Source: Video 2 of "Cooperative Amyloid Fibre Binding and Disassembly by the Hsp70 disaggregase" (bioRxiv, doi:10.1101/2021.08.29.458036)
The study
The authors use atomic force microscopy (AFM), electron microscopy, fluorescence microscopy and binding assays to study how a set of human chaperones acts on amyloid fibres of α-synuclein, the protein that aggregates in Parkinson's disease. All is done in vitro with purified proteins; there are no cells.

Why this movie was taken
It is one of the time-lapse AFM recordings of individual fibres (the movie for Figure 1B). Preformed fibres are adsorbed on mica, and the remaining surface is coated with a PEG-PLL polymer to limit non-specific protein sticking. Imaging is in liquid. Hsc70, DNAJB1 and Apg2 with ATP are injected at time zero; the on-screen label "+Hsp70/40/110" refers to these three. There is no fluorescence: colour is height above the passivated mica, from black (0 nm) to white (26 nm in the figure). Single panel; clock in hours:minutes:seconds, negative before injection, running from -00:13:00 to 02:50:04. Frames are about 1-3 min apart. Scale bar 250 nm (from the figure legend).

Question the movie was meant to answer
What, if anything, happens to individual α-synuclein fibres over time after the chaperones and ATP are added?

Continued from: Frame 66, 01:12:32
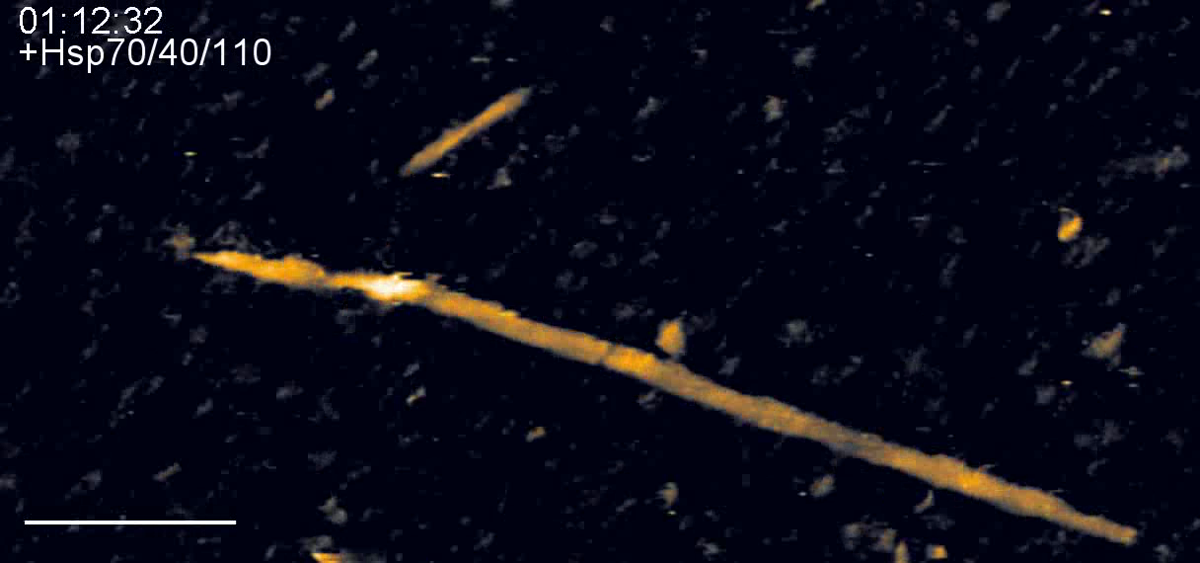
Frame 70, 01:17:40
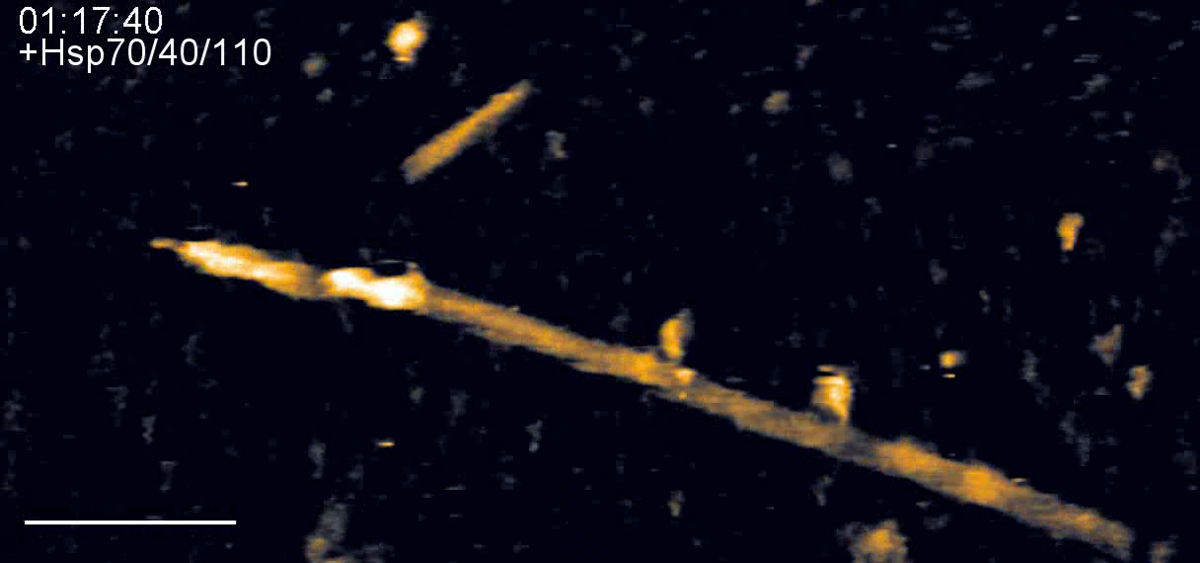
The long α-synuclein fibre was probably not dismantled at its exposed end, contrary to the possibility I raised: the end reaches its earlier outward position at 01:13:49, pulls back by 01:15:06, and is out again at 01:16:23 and 01:17:40. Swings of about 45 nm or more between scans fit a loosely anchored tip better than repeated extraction and regrowth. The short fibre stays near 170-180 nm and the far end holds, so disassembly remains stalled.

By 01:17:40 the end segment approaches the top of the height range. Further chaperone loading there could explain this, though lifting could too; general broadening is probably a tip effect. A lower neck separates it from the old stub, which only regains the length it had before.

Tall particles also arrive. One near the short fibre persists from 01:15:06. Another appears at 01:16:23 and leaves only a small remnant, while a new one now touches the long fibre about 140 nm away, possibly the same material moved. They could be chaperone clusters or displaced aggregates.

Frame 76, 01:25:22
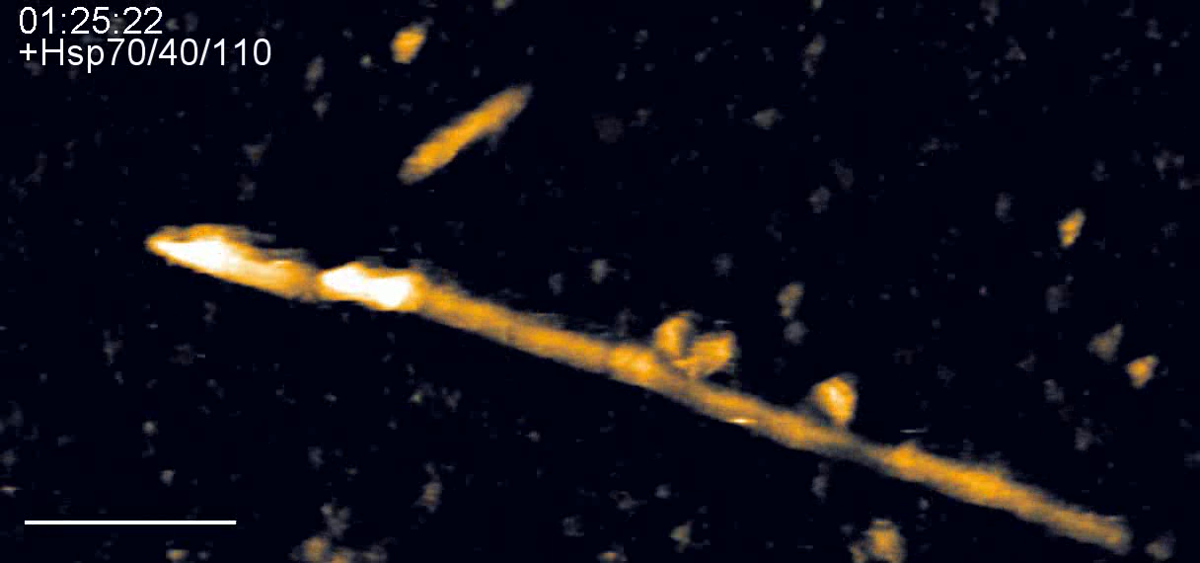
The chaperones remain stalled on the α-synuclein fibres: through 01:25:22 the short fibre stays near 180 nm and the long one keeps both ends without breaking. Its exposed end now swings far less between scans, so the loosely anchored tip has probably settled, perhaps held down by bound material. It rests about 45 nm further out than after the first burst, whereas the short fibre's end has moved only a few nanometres, so part of the length that seemed lost had probably just been loose.

The end segment stays tall and its tall part lengthens, with ragged material along its side from 01:18:57. Sustained height fits locally dense chaperones better than a passing flicker, but lifting or adsorbed aggregate is possible. Such crowding still does not restart extraction. The old stub beyond the low neck is tall too, apart from a brief dip at 01:18:57, but its height predates the chaperones.

A tall lobe appears beside the clump at 01:18:57, then lies lower and stays, while the particle newly touching the fibre also remains. They are probably captured aggregates or chaperone clusters; neither visibly damages the fibre beneath.

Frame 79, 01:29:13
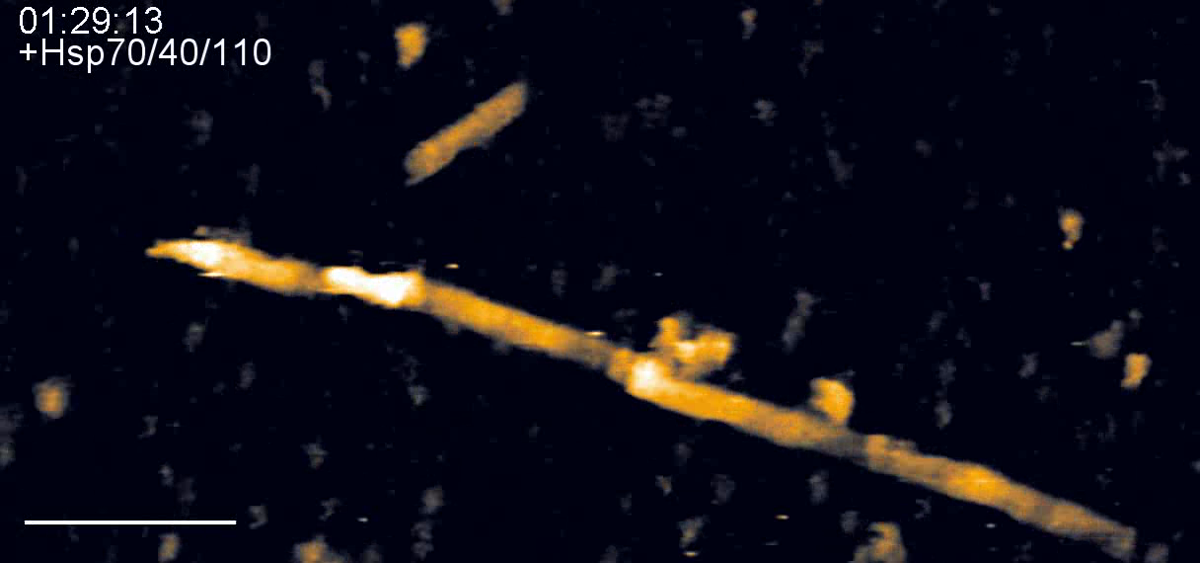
The long α-synuclein fibre has probably fractured across its middle, beside the captured clump. It is still continuous at 01:26:39, but by 01:27:56 the far segment starts as a separate tapered point, slightly out of line with the other half, just past the raised stretch of fibre beside the clump. At 01:29:13 a tall knob occupies that junction, and the fibre is pinched near where the crease had crossed it. Nearby particles and both outer ends stay in place, so a jump in scanning is unlikely to explain the offset. The fibre thus seems to have failed where it had looked altered for some twenty minutes.

No gap opens, so this is breakage without visible subunit loss. Hsc70 crowding may have strained the core here, or the scanning tip may have broken a spot weakened by the clump; my earlier statement that the attached material leaves the fibre undamaged is now doubtful. The knob is probably a lifted end or newly gathered chaperones.

If the break is real, it creates two fresh ends from which extraction could begin. The short fibre remains near 180 nm. The end segment's tall patch and the old stub persist, although the patch has become narrower.

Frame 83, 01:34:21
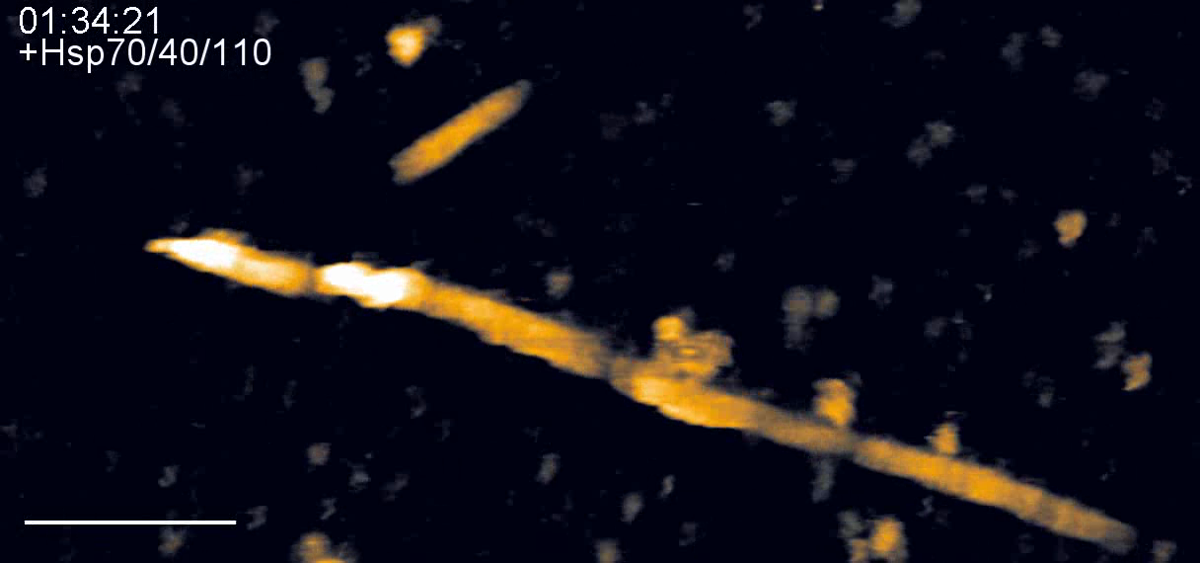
The long α-synuclein fibre has not been dismantled from its suspected mid-fibre break. The offset persists but no gap opens, and the tall knob subsides from 01:33:04, so it was probably a lifted end settling or bound chaperones dispersing. If fresh ends exist there, they are not enough to start a run, as with the ends left by the first burst.

A second weak spot shows in the low stretch beyond the attached particle. It almost disappears at 01:30:30, regains height by 01:31:47 and is continuous at 01:33:04 with a narrow notch. Such quick recovery fits a poorly held or shifting segment better than extraction, though a crack is possible. A small particle beside it at 01:30:30 is gone by 01:33:04, when a similar one sits about 60-75 nm further along, perhaps the same material sliding or rebinding.

Chaperones probably remain crowded on the end segment, whose tall patch regains breadth. The short fibre and both outer ends hold. By 01:34:21 the fibre between the clump and the attached particle steps down to a lower, thinner stretch, perhaps lost coat or early core loss, unconfirmed by one scan.

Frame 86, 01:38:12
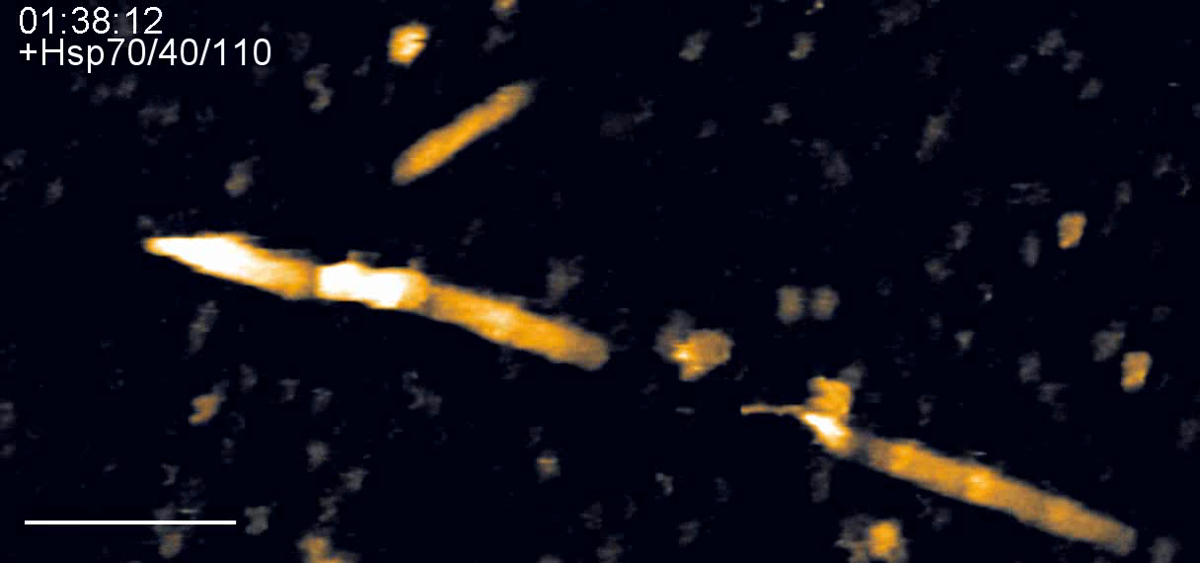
The long α-synuclein fibre has lost about 240 nm of its middle within one scan, probably in a second chaperone-driven run of disassembly. The segment is still present at 01:36:55 and almost gone by 01:38:12, from the suspected mid-fibre break to the particle attached further along. That confirms the break and revises my view that its fresh ends could not start a run.

The loss is one-sided: the half that carries the stub and the crowded end segment keeps its broken end, while the other half retreats. The lost segment had thinned near the attached particle, and there a second tall, offset edge appeared at 01:36:55, so a second fracture may have freed it whole instead. Yet the clump beside it, the short fibre and both outer ends stay put, making simple sweeping less likely. Extraction would require roughly 1,000 monomers to leave in about 77 s, assuming two protofilaments.

The retreat stops at a tall crest with a thin strand along the scan direction, perhaps residual protofilament or an end moving under the tip.

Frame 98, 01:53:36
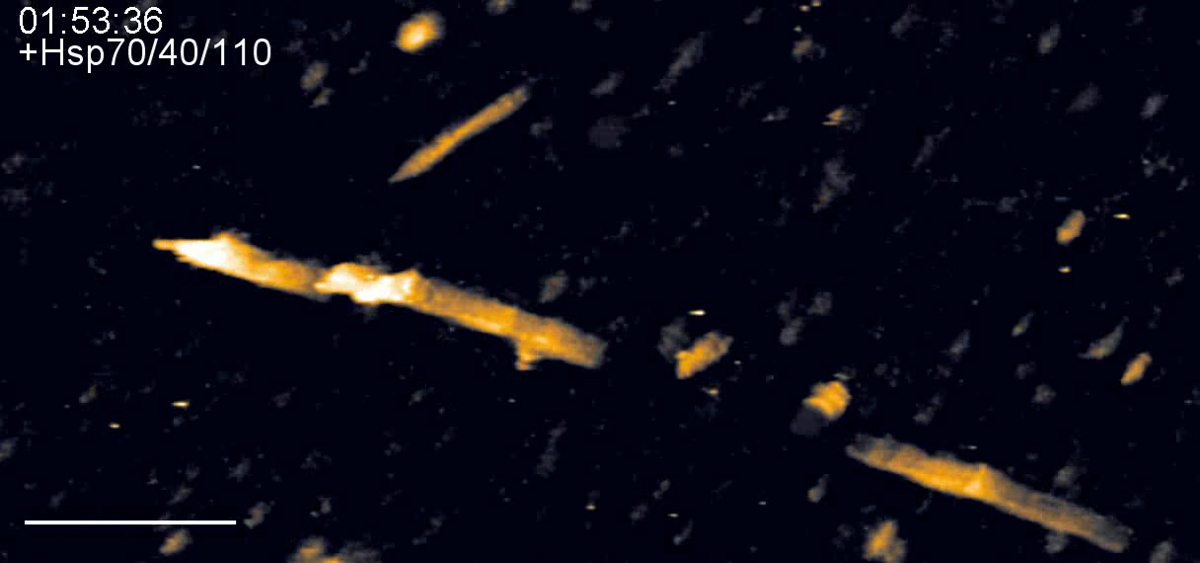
The second run of disassembly has largely stopped, leaving the long α-synuclein fibre as two separate pieces. The gap stays open for fifteen minutes, so its middle is truly lost, though extraction and release of an intact segment remain possible.

Only the far piece's fresh end keeps eroding. Its thin strand and tall crest are gone by 01:40:46, ragged fragments flick about there at 01:43:20, and a small knob remains at 01:45:54. By 01:47:11 the end sits roughly 40 nm further back, where it stays. This favours a frayed, loosely held tip over stable residual protofilament; chaperones probably finished dismantling it, or it detached.

The opposing broken end holds. About 70-100 nm behind it, a side bump appears from 01:40:46, is tall at 01:47:11, projects furthest at 01:51:02, then shrinks, perhaps captured aggregate, clustered chaperones or frayed fibre. The crowded end segment, the stub and the short fibre keep their lengths; their narrower, rougher look at 01:53:36 is probably tip contact, and the far piece's thinner outer half is unconfirmed.

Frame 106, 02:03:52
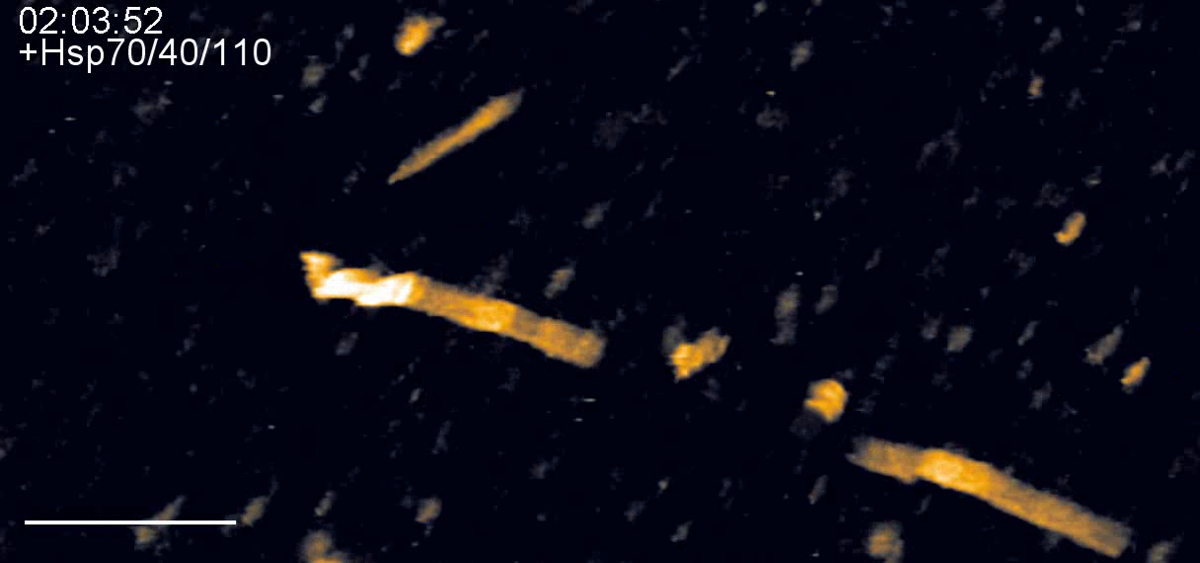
The chaperones have probably launched a third, large run of disassembly at the long α-synuclein fibre's original exposed end. Its crowded end segment is intact at 02:00:01, but by 02:01:18 about 140 nm of fibre body has gone. Little more is lost by 02:02:35, then roughly another 45 nm by 02:03:52. Most of the loss thus falls within one scan, followed by a pause and a second step: rapid Hsc70-driven extraction in bursts would fit, but so would release of successive pieces. The thin strand at 02:01:18 and 02:02:35 lies along the scan direction, so it may be a frayed end moving under the tip.

Loss now reaches the old stub, where a ragged hook remains; one scan cannot show that it stops there. The crowded end segment has gone after all, so dense binding may prime a run without setting its start.

On this fibre all three runs advanced in the same direction, while ends facing the other way held. Structural polarity of the fibre could explain this, since α-synuclein fibrils are polar [PMC6092118], but the scanning tip could also favour one direction. The short fibre and far piece keep their lengths.

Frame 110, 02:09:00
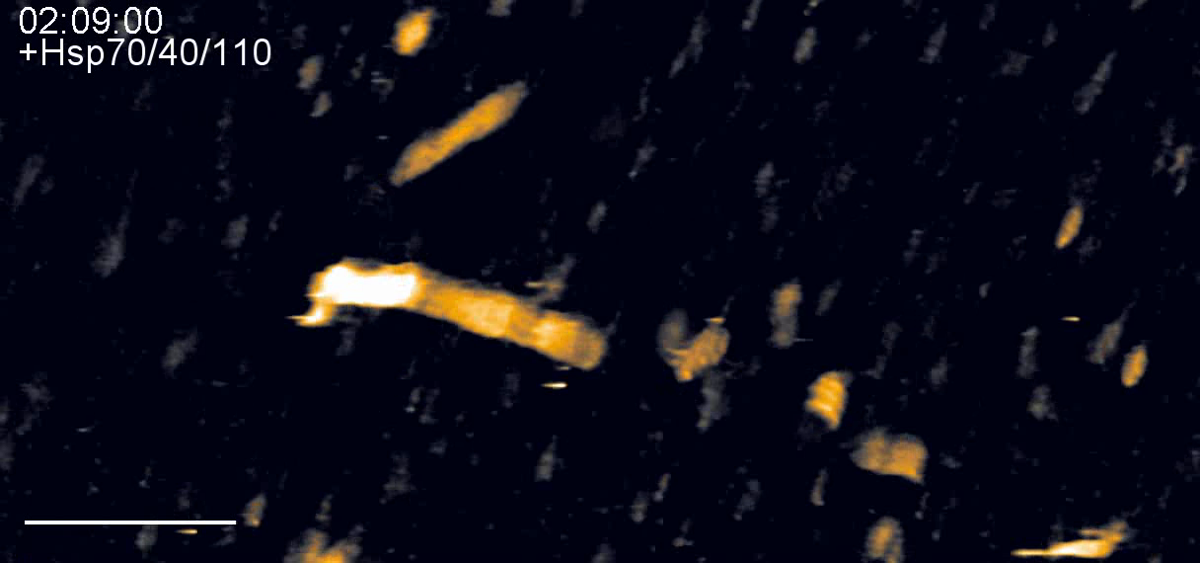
The chaperones have probably driven a fourth run of disassembly, this time through the far piece of the long α-synuclein fibre. It was about 335 nm long at 02:03:52. One scan later it is a stump of roughly 85 nm and a tapered remnant near the old outer end, with about 150 nm of fibre gone between them. The break lies where a lower stretch had met a taller one, perhaps a weak point or the edge of a chaperone cluster.

The stump keeps its fresh end through 02:09:00, so the loss is again one-sided and in the same direction, as fibre polarity would predict. Release of an intact segment remains possible within one scan. The outer remnant shrinks to a ragged scrap by 02:06:26 and then becomes streaky and shifts, suggesting a loosely held piece still losing material.

The third run has stopped at the old stub: its hook flips to the other side, fitting a flexible frayed end, while the fibre body and short fibre hold. General broadening at 02:09:00 is probably a tip effect.

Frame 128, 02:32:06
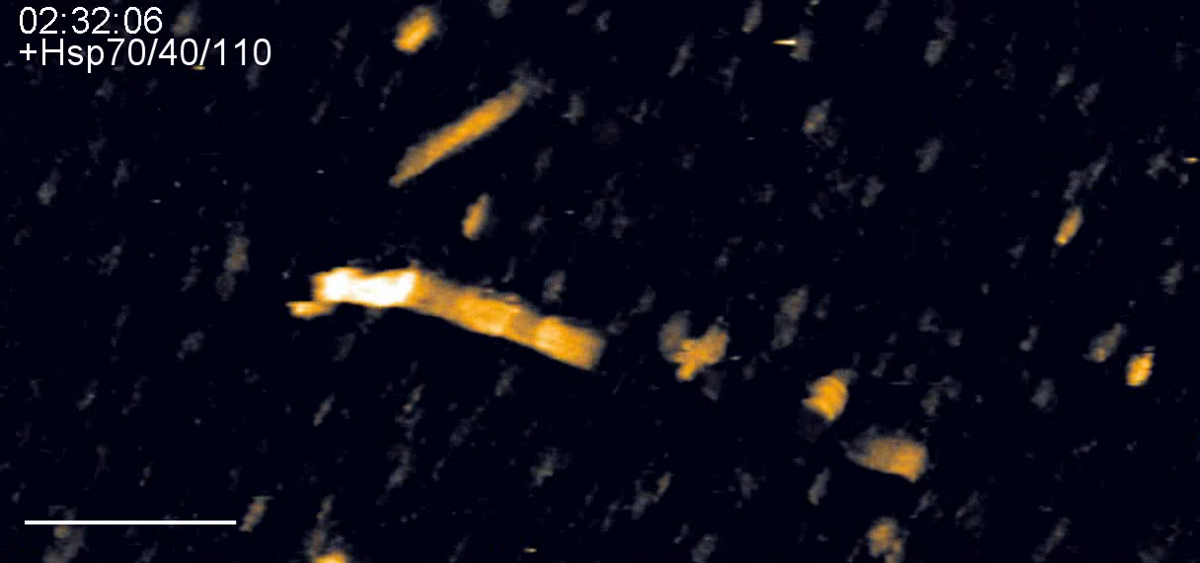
The chaperones have stalled again on the firmly held α-synuclein pieces: the body of the long fibre stays near 350 nm, the stump near 80-85 nm, and the short fibre near 175-190 nm for 23 minutes. Long pauses between sudden losses again suggest that starting a run, rather than extraction itself, limits disassembly.

The exception is the outer remnant of the far piece. It is streaky and unsteady at first, looks compact at 02:16:42 and 02:20:33 but trails a long streak between them at 02:19:16, shrinks by 02:24:24 and is gone by 02:30:49. Neighbouring structures keep their positions, so drift out of the field is unlikely. Chaperones may have finished it, but this loose piece could equally have detached.

The hook beside the old stub changes shape without disappearing, so a frayed end can persist without restarting a run. The stub also stays tall. A particle about 50 nm long settles between the two fibres by 02:10:17 and remains, perhaps a released fragment or a chaperone cluster.

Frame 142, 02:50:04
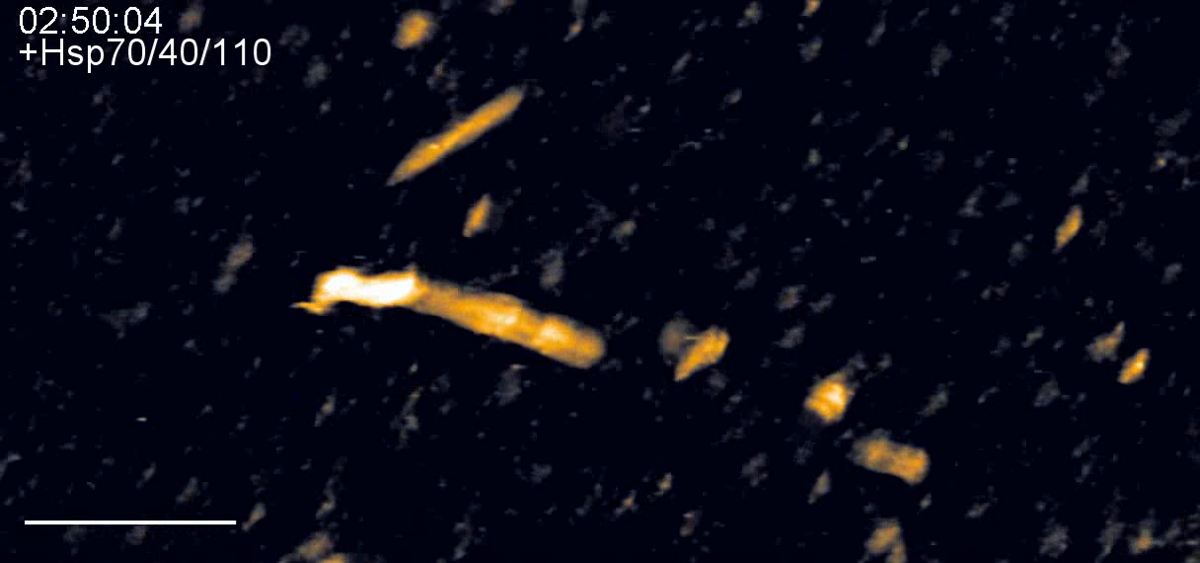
The chaperones remain stalled to the end of the recording. The long fibre's body stays near 350 nm, the stump near 80-85 nm and the short fibre near 180-190 nm, and the thinner outlines from 02:43:39 affect all of them, so tip contact explains those. The hook beside the old stub folds almost out of view at 02:47:30 and is back by 02:50:04, as a flexible frayed end would be, and the stub itself stays tall.

These anchored pieces have now been quiet for about 40 minutes. The first and second runs were an hour apart, so this need not mean that the chaperones are spent, though falling ATP cannot be excluded.

About two-thirds of the long fibre has gone, in sudden, mostly one-directional losses, while the short fibre lost about a third in one early episode. This fits rare initiation followed by rapid Hsc70-driven extraction, but monomers are not resolved, so release of larger pieces remains possible.

